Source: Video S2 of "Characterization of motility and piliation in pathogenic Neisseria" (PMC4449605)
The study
The authors use live imaging and tracking to characterise twitching motility, the surface movement that depends on retraction of type IV pili, in Neisseria meningitidis and N. gonorrhoeae. They also examine visible pilus filaments and the retraction ATPase PilT.

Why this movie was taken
It is the N. meningitidis example (strain FAM20) of live filament imaging; a companion movie shows N. gonorrhoeae FA1090. Live bacteria, about 1 µm across, were stained with the amine-reactive dye DyLight 488 NHS-ester, which labels both cells and pili, and placed on poly-D-lysine-coated glass in GC broth at 37°C. Single greyscale panel, TIRF microscopy: only dye within about 100 nm of the glass is efficiently excited. A single pilus cannot be told from a bundle, pili made after staining may be unlabelled, and the stain fades during imaging. The printed clock, at left, is in seconds, 0 to 9.409 over 202 frames (about 0.05 s apart). Scale bar 5 µm.

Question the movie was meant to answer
How do the bacteria behave on the surface over time, and what labelled filaments, if any, can be seen around them?

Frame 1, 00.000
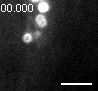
These meningococci move with type IV pili: thin polymers of the pilin PilE, micrometres long, extended by the ATPase PilF. In Neisseria generally, pili stick to a surface or to a neighbour, and PilT then drives their disassembly into the envelope, pulling the cell along. Cocci carry pili around the body, so net movement reflects a tug-of-war among them. The amine dye marks surface proteins, pilins included, so the movie asks whether filaments can be seen and whether cells shift as filaments change. Poly-D-lysine may also hold cells and pili by charge, independently of retraction.

At the start, the bacteria lie in a loose chain, a spacing that pili could maintain, though no link is resolved. One pair remains joined across an oblique septum, the diplococcus left by incomplete separation after division. A round coccus beside it stains as a rim around a dimmer centre, as expected for dye bound to the envelope. Next to that coccus is a much fainter patch, probably a cell held higher above the glass or poorly stained, or else a tangle of pili. Very faint streaks near it could be filaments, but none is convincing yet. Unseen pili may still be present, unlabelled or beyond the evanescent field. One frame cannot show motility.

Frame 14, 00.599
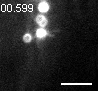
A meningococcus comes down against the glass, and it has labelled filaments around it. The faint patch beside the round coccus stays dim until about 0.4 s, then turns into a compact bright spot and a full, saturated cell within 0.2 s. Stain cannot increase that fast, so the patch was a well-stained cell held above the evanescent field, not a poorly stained one. Pilus retraction could pull it down, since gonococcal pili retract at 1–2 µm/s [PMC3691265], but thermal bobbing on tethers or capture by polylysine would look similar.

On its side away from the round coccus, a bright filament, a pilus or bundle, points outward, bends and flickers; a fainter outer segment lies about 4 µm from the patch at first. The outer end keeps within roughly 0.4 µm of one place, as if touching the glass, while the patch shifts about 0.5–0.8 µm toward it. Part of that shift may be the flickering filament base. A faint oblique streak also flickers beside the diplococcus; it may be a filament of a neighbour, but no owner is resolved.

The round coccus and diplococcus hardly shift, suggesting firmer anchoring, while the cell at the field edge fades from view by about 0.2 s, moving away or lifting off.

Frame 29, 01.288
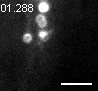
The newly landed meningococcus holds its place while one of its filaments appears to shorten. It stays saturated and close to the glass until about 1.2 s, with a net shift near 0.1 µm, then within 0.1 s shrinks to a bright patch with a dim lobe beside it. Bleaching would be slower, so the cell has probably tilted or lifted by about 100 nm, keeping one side near the surface.

Its filaments splay as a brush, first as a wedge, then as separate strands, with another tuft on the side away from the diplococcus. The strand facing away from the round coccus reaches about 2.9 µm from the cell centre at 0.7 s and only about 2.2 µm by 1.2 s. The loss is gradual, near 1.5 µm/s, and begins well before the cell lifts, so it fits PilT-driven retraction of a free or slipping pilus. The strand also swings by some 15° meanwhile, so an end tipping out of the excited layer remains possible.

The faint streak beside the diplococcus flickers again between about 0.9 and 1.2 s, its owner still unclear. The diplococcus swivels by roughly 10°, so its anchorage is not fully rigid, while the round coccus holds its place.

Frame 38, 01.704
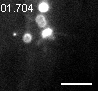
The meningococcus begins a directed run, still bobbing in and out of close contact as it goes. It comes down to a broad saturated contact by 1.47 s, tilts or lifts again within 0.1 s, then recontacts. Meanwhile its contact centre shifts about 0.7 µm away from the round coccus, past the end of the diplococcus, in successive steps the same way. That is nearly 1.8 µm/s, within the range of Neisseria pilus retraction, though rocking over the glass could add to it.

The run heads toward the strand that had been shortening. The strand's outer end now stays in nearly the same place while the cell closes on it, until it merges with the cell's glare near 1.45 s. A stuck pilus being reeled in would look like this, and so would a cell rolling over a fixed filament. The strand on the side it is leaving also keeps nearly the same place, as a filament stuck to the polylysine would, and at the end a new faint filament reaches ahead.

A labelled particle much smaller than a cell appears beyond the round coccus by 1.66 s and moves roughly 0.4 µm in one frame. It is probably a membrane bleb or a dye aggregate; its source is not seen. The round coccus stays anchored.

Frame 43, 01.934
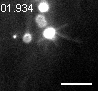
The meningococcus settles back into close contact while its run continues, and reveals its widest spread of filaments so far. Its contact, partial and oblique at first, fills to a full saturated disc by about 1.84 s, and its centre moves roughly 0.4 µm further from the round coccus. Two straight filaments now fan out ahead, about 4 and 2 µm long, with shorter ones beneath; each may be a single pilus or a bundle.

The longest seems to gain about 2 µm in 0.1 s. That is far faster than pilin polymerisation, measured at about 0.9 µm/s in gonococci [PMC8914258], so a pre-existing filament probably swung down into the excited layer as the cell settled. The shorter one's outer part showed before its base, which also fits.

The movement toward these filaments would suit pulling, but neither shortens here: the shorter one's far end advances along with the cell. The small particle jitters back and forth within about 1 µm, suggesting thermal motion, perhaps on a tether.

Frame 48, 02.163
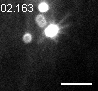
The meningococcus keeps running away from the round coccus, now veering past the diplococcus toward the steeper of the filaments ahead. Its contact centre advances about 0.45 µm in 0.23 s, near 2 µm/s, while the saturated patch widens, so part of this shift may be the cell settling or rolling onto that side. The run has now lasted about 0.9 s without a clear reversal, which is more persistent than free thermal swinging would be and suits active pulling by pili.

The visible filaments do not show which one pulls. The shorter forward filament's far end moves ahead with the cell, staying about 3.2–3.6 µm from its centre, so it is not being reeled in over this interval. A second, steeper strand joins it by 2.12 s and extends about 3 µm beyond the cell, in the direction of the new heading. The 4 µm filament vanishes mostly within 0.1 s, much too fast for known retraction, so it probably swung out of the excited layer.

The small particle dims and is gone by 2.07 s, probably having lifted off. The round coccus and diplococcus stay anchored.

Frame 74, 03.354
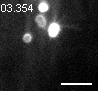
The meningococcus ends its run, pivots, and then becomes almost as still as its anchored neighbours. It advances about 0.5 µm by roughly 2.6 s, which brings the run to about 2 µm in 1.4 s, close to the 1.5 µm/s reported for gonococcal twitching [PMC3691265]. It then stays within about 0.1 µm and its frame-to-frame jitter is only about 0.03 µm, so several tethers or the polylysine probably now hold it taut. Its outline is clearly elongated, so it may be a dividing cell or diplococcus rather than a simple coccus, and its long axis turns by about 40° between 2.3 and 2.76 s and a little more later. The strand on its trailing side fades by 2.58 s, during that turn. Releasing that tether could let the remaining pili swing the cell round, but the strand may only have lifted off the glass.

The forward filaments weaken, reappear several micrometres long, fade again, and are replaced by a faint strand roughly 3 µm long at a new angle. This coming and going while the cell is still shows filaments swinging through the excited layer, not retracting.

A small particle flickers into view in open fluid, probably diffusing. The round coccus and its neighbouring diplococcus stay anchored.

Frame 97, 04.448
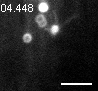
The meningococcus stays held in place for about a second, then partly lifts or tilts off the glass while its filaments keep sweeping. It remains saturated through about 4.35 s, then shrinks to a smaller bright patch by 4.45 s, too fast for bleaching. The patch's centre shifts only about 0.15 µm, so tethers may limit sideways travel while still letting it bob.

A filament pointing past the diplococcus toward the brightest cell of the chain swings outward, blurs, arches, kinks, straightens and bows again, as expected of a flexible pilus or bundle bent by thermal motion and flow. Another, roughly 3 µm long on the side away from the round coccus, keeps reappearing with its end near the same place from 3.64 s, then turns by some 15–20° between 4.27 and 4.45 s with no clear shortening. These filaments behave as passive tethers, though labelled pili could miss PilT activity in unlabelled ones.

A short strand now reaches toward the near end of the diplococcus and remains as the cell begins to lift. It could be a tether to the glass or to that neighbour, but attachment is unresolved. The cell at the field edge lights up for a moment near 3.95 s, so a cell there also rises and falls over the glass. The diplococcus and round coccus stay anchored.

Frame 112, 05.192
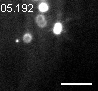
The loosely held meningococcus lifts further off the glass without escaping, then is recaptured. It dims to a faint two-lobed shape by about 4.7 s, stays faint to 4.85 s, then is saturated again within 0.1 s. Recovery that fast rules out bleaching: the cell rose out of the evanescent field and dropped back. It drifts only about 0.5 µm meanwhile, away from the diplococcus, so tethering pili probably limit its travel. Retraction could have pulled it down, but thermal bobbing and polylysine capture fit equally well. The two lobes and renewed elongated contact, almost 2 µm long, strengthen the case for a dividing cell or diplococcus.

The strand toward the neighbouring diplococcus, which I said persisted through the lift, vanishes as the cell rises further, returns in nearly the same direction at 5.04 s, then weakens. It was therefore not lying stuck along the glass throughout. Other filaments also reappear with contact, again without measurable shortening.

A bright small particle arrives beyond the round coccus by 5.19 s, possibly the earlier one. The other cells stay anchored.

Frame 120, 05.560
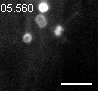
The loosely held meningococcus lifts off the glass again, this time gradually. Its contact shrinks and dims in steps over about 0.3 s, and its centre moves roughly 0.4 µm, still away from the diplococcus. Bleaching cannot be excluded from this slower loss alone, but the anchored cells barely dim, so the cell is probably tilting or rising on slack tethers. As saturation clears, two lobes and a notch appear, further supporting a dividing cell or diplococcus.

Its long filament, on the side away from the round coccus, ends about 3.5 µm from the cell. Its outer part keeps reappearing within less than 1 µm of the same place, while its base is often invisible. The base probably rises with the cell while the outer end stays near the glass, perhaps adhering. It shows no net shortening and the cell is not drawn toward its tip, so here it resembles a passive tether more than a retracting pilus.

The small particle flickers within about 1 µm beside the round coccus, then vanishes, consistent with thermal bobbing, perhaps on an unseen tether.

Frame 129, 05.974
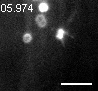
The loosely held meningococcus settles back onto the glass. Its two dim lobes brighten steadily and fuse into one saturated, elongated contact by about 5.8 s, so the preceding dimming was tilt or lift rather than the bleaching I had left open. It also slides about 0.6 µm further from the diplococcus, perhaps partly by rolling.

Its pili, single or bundled, come back into the excited layer as it settles. A strand about 1.5 µm long appears by 5.70 s at the end facing away from the diplococcus and turns by some 25°. Its tip moves with the cell rather than staying fixed, suggesting a free, swinging filament. Another on the adjacent flank looks hooked, then stubby, then straight and longer, probably flexing in depth.

The long filament's outer part persists within about 0.5 µm of its old place while the cell moves slightly away from its end. That filament is not reeling the cell in, though unlabelled pili could be pulling elsewhere. The other cells stay anchored.

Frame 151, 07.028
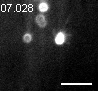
The meningococcus sinks into its broadest contact since it last lifted, while creeping away from the diplococcus. It first keeps two saturated lobes with a notch, as a dividing cell or diplococcus would; from about 6.5 s they merge and widen. Its contact centre moves some 0.7 µm overall, faster in the second half at about 0.9 µm/s. PilT-driven retraction could do that, but asymmetric settling or rolling would also shift the centre. The brightest cell in the chain meanwhile dims slightly at its centre, probably bleaching, so the mobile cell's growing signal does mean closer approach.

Most filaments vanish by 6.2 s while the cell stays saturated, so pili can leave the excited layer without the cell lifting. At about 6.65 s a straight filament some 3 µm long shows for a frame or two at a steeper angle than before, its end more than 1 µm from the old long filament's. Either that filament's outer end has come free or this is another one. It then flickers faintly, the strand toward the diplococcus returns, and short filaments fan from the flank by 7.03 s. The cell moves away from the long strand, so that strand is not pulling it.

A small particle appears beyond the round coccus at about 6.57 s, covers more than 1 µm within 0.2 s and fades by 7 s, probably diffusing.

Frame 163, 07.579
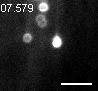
The meningococcus now changes course and makes a quick jump back toward the round coccus. It stays saturated throughout, so it remains close to the glass. Until about 7.4 s it slides roughly 0.5 µm further from the diplococcus at near 1.4 µm/s, then turns sideways and covers about 0.4 µm in roughly 0.15 s, above 2 µm/s and faster than its earlier slide, while its long axis swings slightly.

The turn follows fading of the filament fan on the flank facing away from the round coccus. The longer filament on that side reappears faintly at 7.49 s, then is lost again. Losing a tether there could let opposing pili win the tug-of-war, and the release of stored tension would suit so abrupt a jump, but these filaments may simply have left the excited layer. No clear filament leads the new movement, so any retracting pilus is unlabelled or hidden, and rolling remains possible.

A short bent filament shows at the trailing end at 7.30 s, later only a stub, probably flexing in depth rather than being retracted. The other cells stay anchored.

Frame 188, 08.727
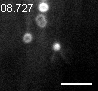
The meningococcus pauses, tips onto one end, then partly lifts off the glass. Its turn toward the round coccus goes no further: until about 8.2 s it stays saturated, teardrop-shaped and almost still. By 8.36 s the narrow end nearer the diplococcus loses contact and the outline becomes round, probably because one lobe of a dividing pair swings upward. The contact also advances about 0.6 µm away from the diplococcus by 8.54 s, near 2 µm/s, and its leading edge moves too, so this is more than the loss of one lobe. It then shrinks to a small bright patch with little sideways shift, while the anchored cells keep their signal, arguing for lift rather than bleaching.

Filaments show first on the trailing side, toward the round coccus and diplococcus, then ahead, where two splay apart. One is about 1.5–2 µm long and the other, fainter, reaches up to about 3 µm. The forward pair becomes visible only late in the advance, by 8.41–8.45 s, and does not visibly shorten. Retraction could have pulled the cell that way, but tipping on flexible tethers fits as well.

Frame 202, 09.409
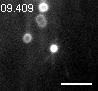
The meningococcus stays captive through one more lift and recapture. It dims to a faint blur by 8.82 s, remains so until about 9.2 s, brightens by 9.32 s and saturates within the next 0.1 s, so bleaching is again ruled out. While raised, its centre swings about 0.5–0.7 µm toward the round coccus's side, back, then over again. Such reversals fit thermal motion on slack tethers, and they differ from its earlier straight runs, which kept one heading for up to 1.4 s.

One forward filament stays visible in most frames even while the cell is faint, and is brightest near 9.25 s, so much of it lies near the glass. Its far end keeps within about 0.5 µm of one place, as an adhering pilus or bundle might; any shortening is within measurement error. At recontact two filaments splay ahead, with a short one opposite. A faint speck about 4.6 µm away could be a long filament's end or a particle.

The anchored cells hold still. The movie thus shows tethered, mobile filaments and bouts of directed movement, but retraction as their cause remains unproven.

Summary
Meningococci extend and, in other work, retract type IV pili, so a cell's position reflects its adhering pili, surface charge and thermal motion. Here the round coccus and the neighbouring diplococcus stayed anchored, while their signal faded slowly, probably by bleaching. One cell behaved differently. Held above the excited layer at first, it reached the glass by 0.6 s. It then ran about 2 µm in 1.4 s (1.2–2.6 s) away from the round coccus, fanning out filaments up to about 4 µm long. It pivoted near the end of that run and stayed held to within about 0.1 µm until 4.35 s. It lifted and was recaptured between 4.45 and 4.9 s, lifted again by 5.56 s, resettled, and moved on in bouts until about 7.4 s. It jumped sideways, paused, tipped and advanced at 8.3–8.5 s, lifted, and recontacted at 9.4 s, about 3.5 µm from its start. Directed runs, still pauses and back-and-forth swinging while raised are therefore three distinct states of the same cell.

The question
The movie answers the question partly. It clearly shows labelled filaments around one bacterium, single pili or bundles, splayed at 1.93 s, bent at 4.45 s, fanned from one flank at 7.03 s and projecting at 9.41 s. The runs kept one heading at about 1.5–2 µm/s, which matches gonococcal twitching at 1.5 µm/s and pilus retraction at 1–2 µm/s [PMC3691265] and is hard to explain by thermal swinging alone. Filament retraction is suggested but not proven. The best hint is one strand that shortened from about 2.9 to 2.2 µm between 0.7 and 1.2 s, after which the cell ran toward its end; the strand also swung, so tipping out of the thin layer is possible. Other filaments kept their length, and the one at 4.4–6.0 s acted as a passive tether. The anchored cells showed no convincing filaments of their own, apart from a faint streak flickering beside the diplococcus before 1.4 s whose owner is unclear.

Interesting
1. The mobile cell lifted repeatedly (1.29, 4.45–4.9, 8.7–9.3 s) but always returned. Slack pili may keep a cell near a surface between contacts. I am confident of the lifting, unsure of its cause. Comparing pilT and pilE mutants, and glass without polylysine, would separate retraction, tethering and charge; without PilT, the straight runs should disappear while the bobbing might remain.

2. The mobile cell looked two-lobed at about 4.7, 5.5 and 6.2 s but round at 9.41 s, so it is probably a dividing pair that can stand on one end. Pili concentrated at one end could favour this, which is a guess. Three-dimensional imaging with a septum or membrane dye, plus pilus labelling, would test it.

3. Small bright particles came and went near the round coccus (1.93, 5.2 s), sometimes staying within about 1 µm. They may be shed membrane blebs caught on pili; dye aggregates are equally possible. A lipid dye, a cell-free stain control and a non-piliated mutant would help.

